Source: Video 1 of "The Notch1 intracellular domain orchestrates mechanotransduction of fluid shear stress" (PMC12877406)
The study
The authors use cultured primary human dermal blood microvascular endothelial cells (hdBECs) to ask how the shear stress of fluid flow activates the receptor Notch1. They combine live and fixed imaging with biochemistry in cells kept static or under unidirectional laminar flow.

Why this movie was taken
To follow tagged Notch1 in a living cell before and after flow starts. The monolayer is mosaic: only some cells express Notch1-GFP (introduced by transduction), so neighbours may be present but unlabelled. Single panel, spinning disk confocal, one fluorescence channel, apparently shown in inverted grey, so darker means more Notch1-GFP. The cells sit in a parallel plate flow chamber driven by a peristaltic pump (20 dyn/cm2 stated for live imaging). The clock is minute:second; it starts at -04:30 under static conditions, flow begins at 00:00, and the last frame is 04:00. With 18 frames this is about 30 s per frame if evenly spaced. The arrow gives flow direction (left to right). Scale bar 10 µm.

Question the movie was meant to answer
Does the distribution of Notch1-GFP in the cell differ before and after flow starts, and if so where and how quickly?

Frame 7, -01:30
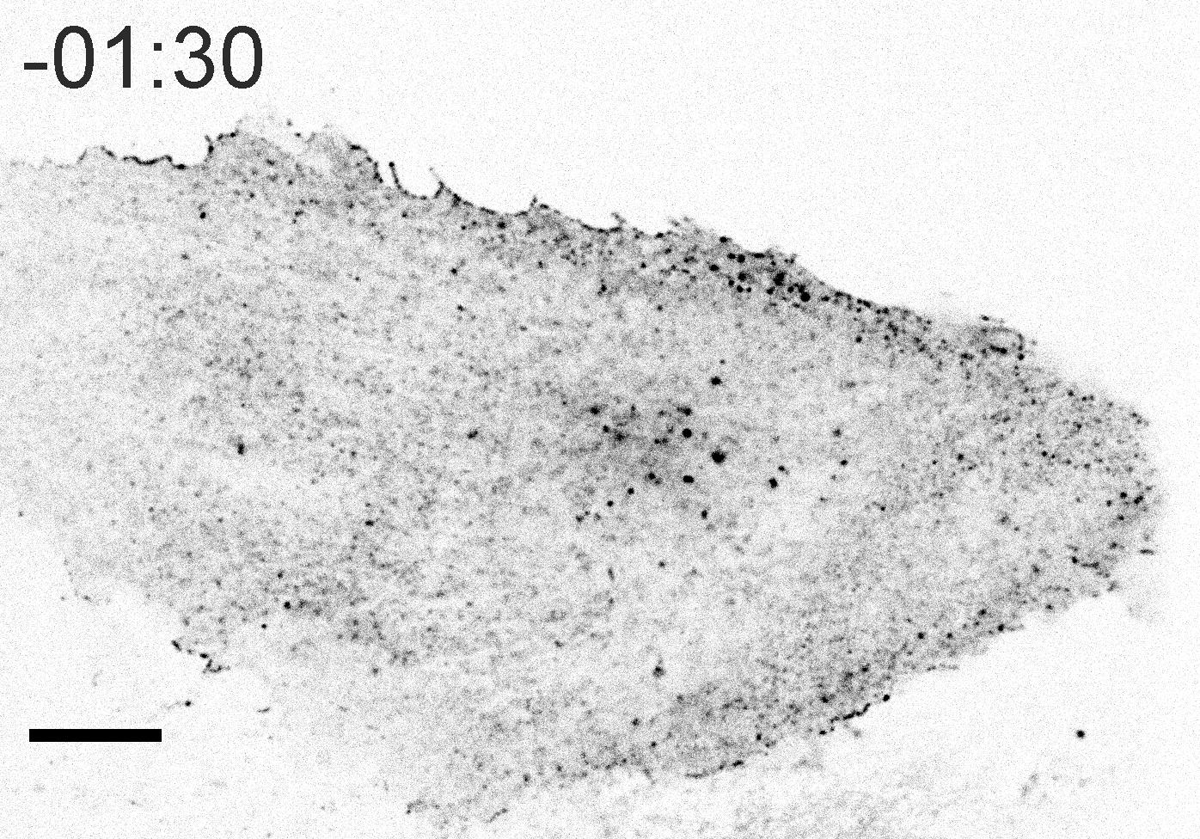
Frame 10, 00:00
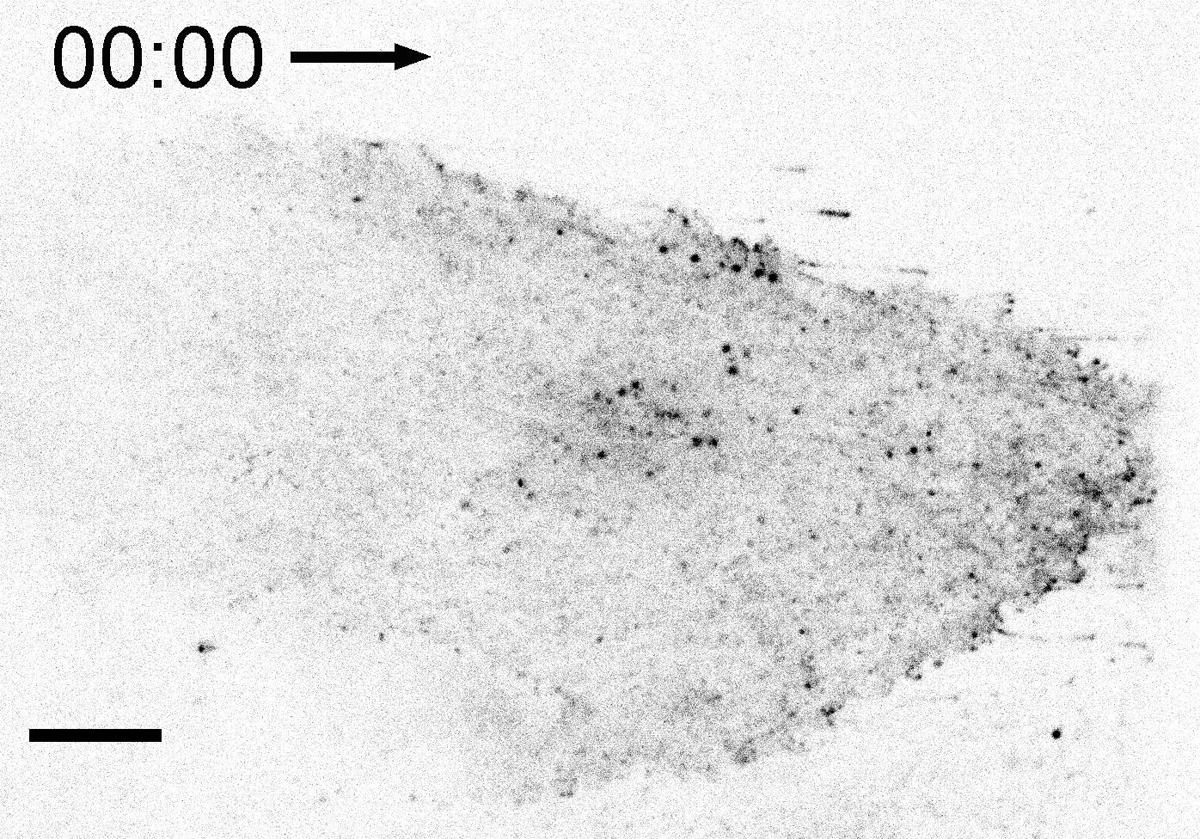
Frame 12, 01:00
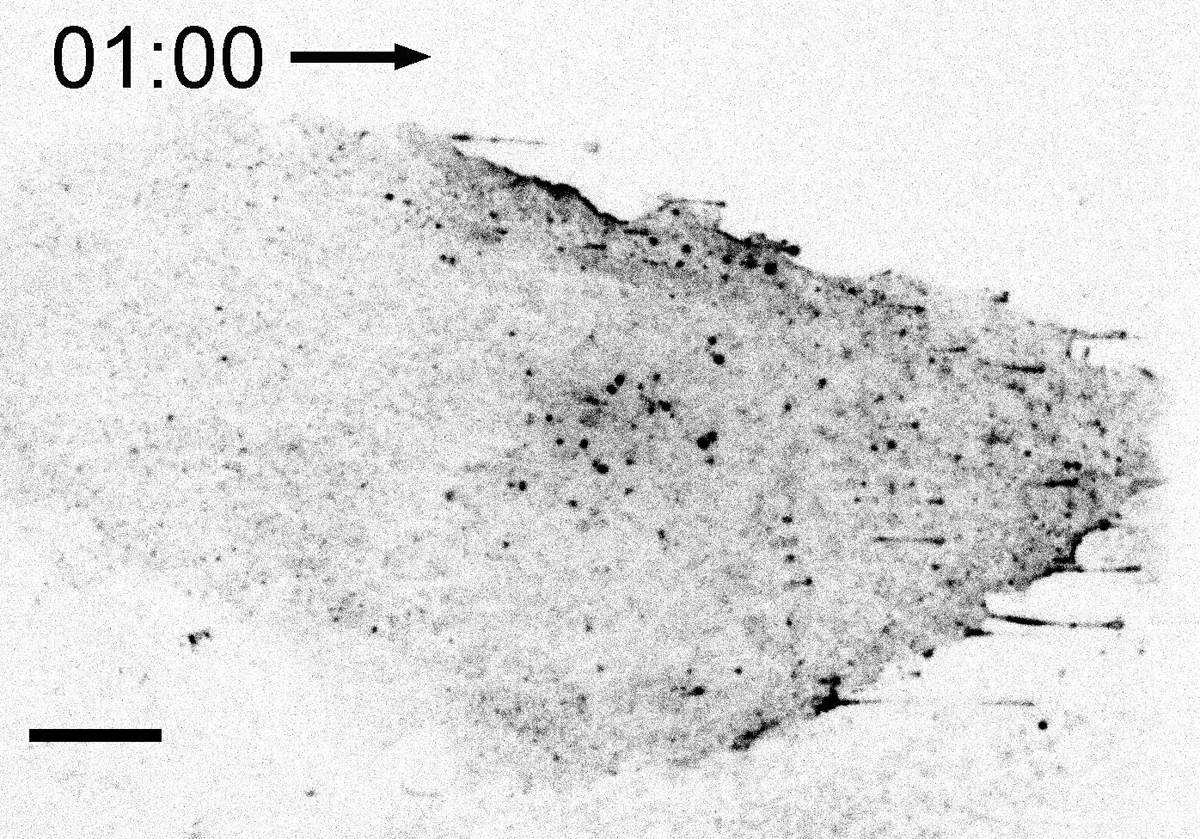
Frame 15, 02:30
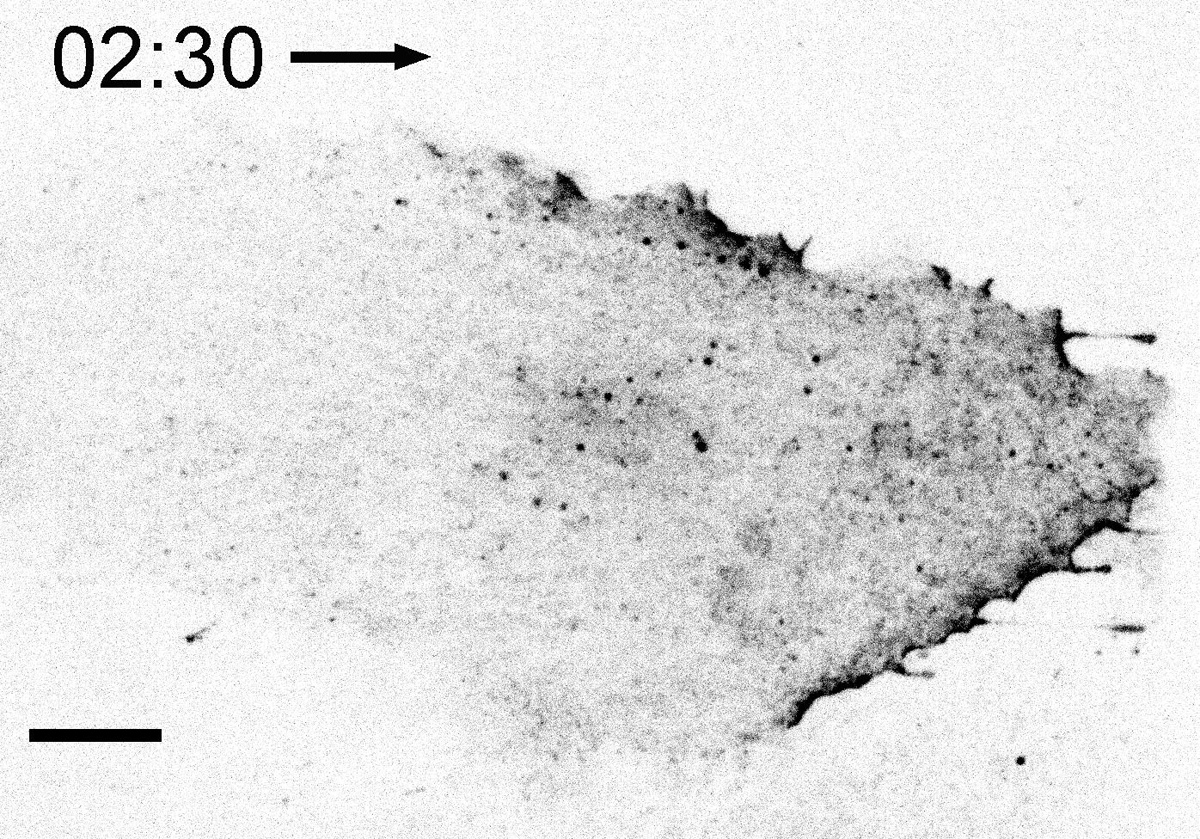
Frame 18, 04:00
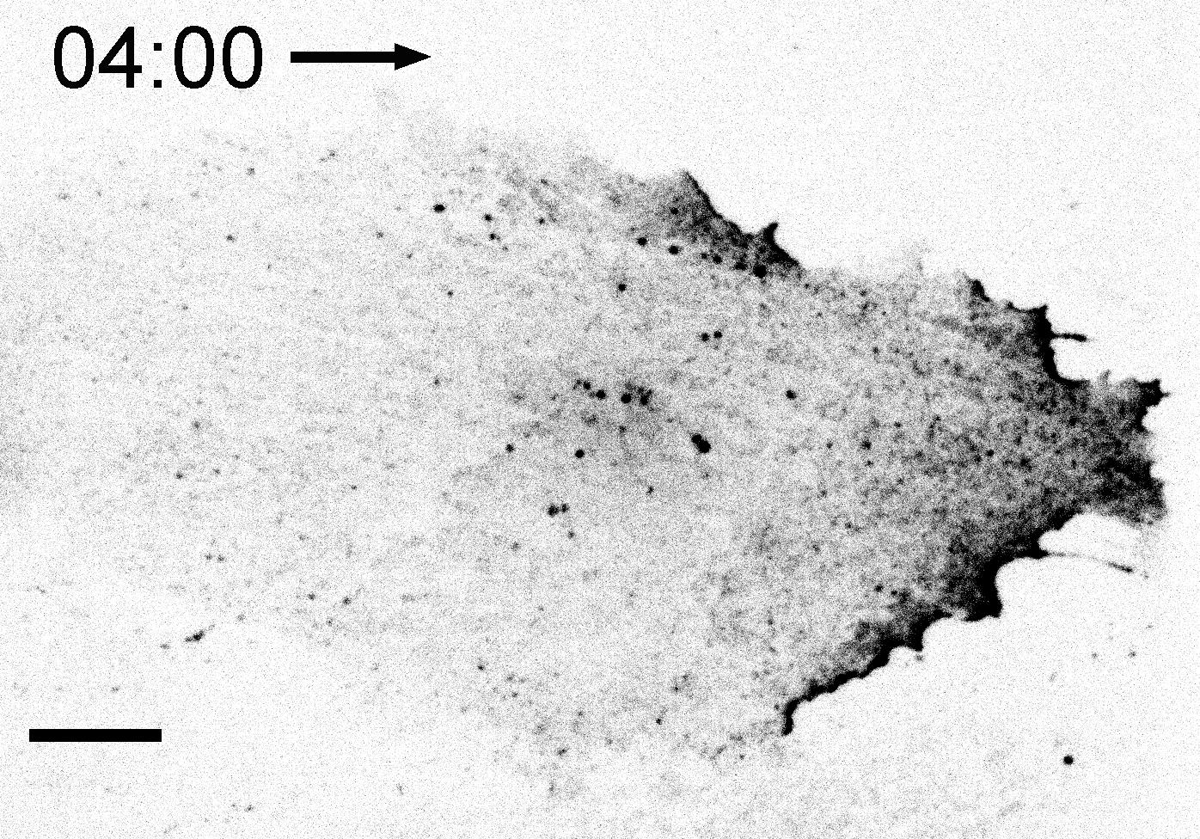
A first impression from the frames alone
The trailing end of the receptor-rich flank band recedes downstream like a sweeping front. Seen: at 00:30-01:00 the dense band on this flank starts far upstream. Its upstream end then retreats frame by frame until by 04:00 only the patch at the step remains, while the band on the opposite flank keeps a nearly fixed upstream end. By eye against the scale bar the retreat is on the order of 10-15 µm in about 3 min. Inference: receptor is first stopped at the edge, then slides along it with the flow, so the margin may act as a rail as well as a barrier. The retreat could report a drift speed of a few µm per minute.

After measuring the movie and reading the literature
Receptor patches on cell edge vanish upstream first
In the one cell filmed as flow started, the Notch1-rich rim on one side lost its signal from the upstream end over about three and a half minutes, but as a separate patch that shrank from both ends rather than one smooth front, and the film cannot tell whether the receptor slid, dispersed or left the focal plane.

This rests on one cell, one flow onset and two flanks. The tests that would settle the cause, a photoactivated spot and a z-stack, do not exist for this movie, and the only other movie has no flow onset.

When flow begins, Notch1-GFP gathers along the margins within a minute. The first reader saw the upstream end of the upper-flank band retreat and proposed that receptor slides along the margin as on a rail.

The upstream-first loss is real. With frames aligned to internal vesicles, the upstream limit moves about 17 µm along the flow axis between 00:30 and 04:00 at two thresholds and about 10 µm at a lower one. Positions further downstream lose half their signal later (rho 0.76, unchanged after brightness normalisation); a synthetic slide gives 0.96 and a synthetic fade gives no order.

A single sweeping front is not supported. The band is two islands, and the downstream one is present when flow starts. In the dense part of the upstream island the order vanishes: its middle lasts longest and its downstream end fades early, so it closes from both sides. Its peak creeps at most 0.6 µm/min relative to vesicles, less in raw coordinates. Whether the limit stalls and jumps or moves gradually depends on the threshold, so the proposed speed is not a measured drift. The other flank also loses a small upstream patch, about 4.6 µm, before holding still.

The cause is open. Inward retraction is excluded because the contour moves outward, and global bleaching because the downstream island brightens. Comparing signal lost by one island with signal gained by the other gives ratios from 0.1 to above 2 depending on the frames chosen, so sliding is neither shown nor excluded. The upstream rim also blurs before it vanishes, and the paper places accumulations at an apical interface, so part of the loss may be the rim leaving the focal plane; nearby vesicles stay bright, which argues only against a global focus shift. On the measured flank, edge angle alone does not explain which patch survives.

The paper reports polarisation within minutes and prints stills in which both islands show, without analysing the flanks in what I read, and calls the mechanism undetermined. Figs 3, 4, S1 and S3 show end points. Earlier work shows NOTCH1 and VE-PTP moving downstream at set time points.

My reading is a modest detail of known polarisation: transient flank patches, lost upstream first.

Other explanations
1. Sliding along the margin (rail), about 25%.
For: upstream-to-downstream order of loss over most of the flank; slanted streaks; gains in island 2 comparable to losses in some frame pairs.
Against: no ordering within the dense part (540-660 px); island 1's downstream end recedes upstream; peak creep is at most 0.6 µm/min and less in raw coordinates, far below the few µm/min proposed. Test needed and not available: photoactivated spot.

2. Local lifting, defocus or flattening of the upstream rim, about 25%.
For: island 1's edge width doubles before it vanishes; the contour becomes diffuse and spreads outward; the left of the cell dims at flow onset (36 to 21) and stays dim; the paper places accumulations at an apical interface.
Against: nearby vesicles stay bright, though they may lie at another height. Test needed and not available: z-stack.

3. Inward edge retraction or whole-cell drift, about 3%: the registered contour moves outward, and drift is 1.4 µm upstream.

4. Bleaching or global brightness, about 2%: island 2 brightens meanwhile, and the order survives normalisation.

5. Local edge angle alone: not supported on the one flank measured. Island 1's steepest bin (33 degrees) fell to 0.44 of its early signal while island 2 (26-30 degrees) rose to 1.2-1.65.

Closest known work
Nearest: PMC12877406 (source, opened). Same movie; reports downstream polarisation in minutes. Left as new: only the order and patchwise manner of loss along the flanks, in one cell.
PMC5696341 (Mack 2017, opened by keyword): NOTCH1 clusters at the downstream pole and re-polarises within 1 h of flow reversal, from many cells at set time points; no minute-scale edge dynamics in the passages read.
PMC10086590 (VE-PTP, opened by keyword): diffuse downstream staining at 5 min, dot-like at 30 min, then internalised; another protein, stained cells at fixed times.
PMC11213468 (caveolin-1 domains, opened by keyword): downstream microdomains after 48 h of flow; no minute-scale edge dynamics in the passages read.
PMC7450064 (magnetic pulling of membrane proteins, search abstract only, not opened): lateral movement by applied force, not flow.

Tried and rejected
- My first reading leaned on a threshold of 140 (stall then jump) and on a one-sixth gain-to-loss ratio. A threshold sweep and other frame pairs showed both are choice-dependent; both claims are withdrawn.
- Edge-following kymographs failed on the lower flank where the neighbour's signal merged (y=838); replaced by fixed corridors.
- The floating bright dot was tried as a stage reference but the tracker switched objects.
- The pooled angle-versus-retention correlation (rho -0.01) is not used: lower-flank edge finding was wrong (late values 17-24 on a visibly dark rim).
- Frame-to-frame pattern cross-correlation gave inconsistent shifts (9, 7, -1, 6, 2, 10, -30 px); no drift speed is taken from it.
- Flank registration from frame 9 to 10 was unreliable, so frames 10-18 were registered separately.

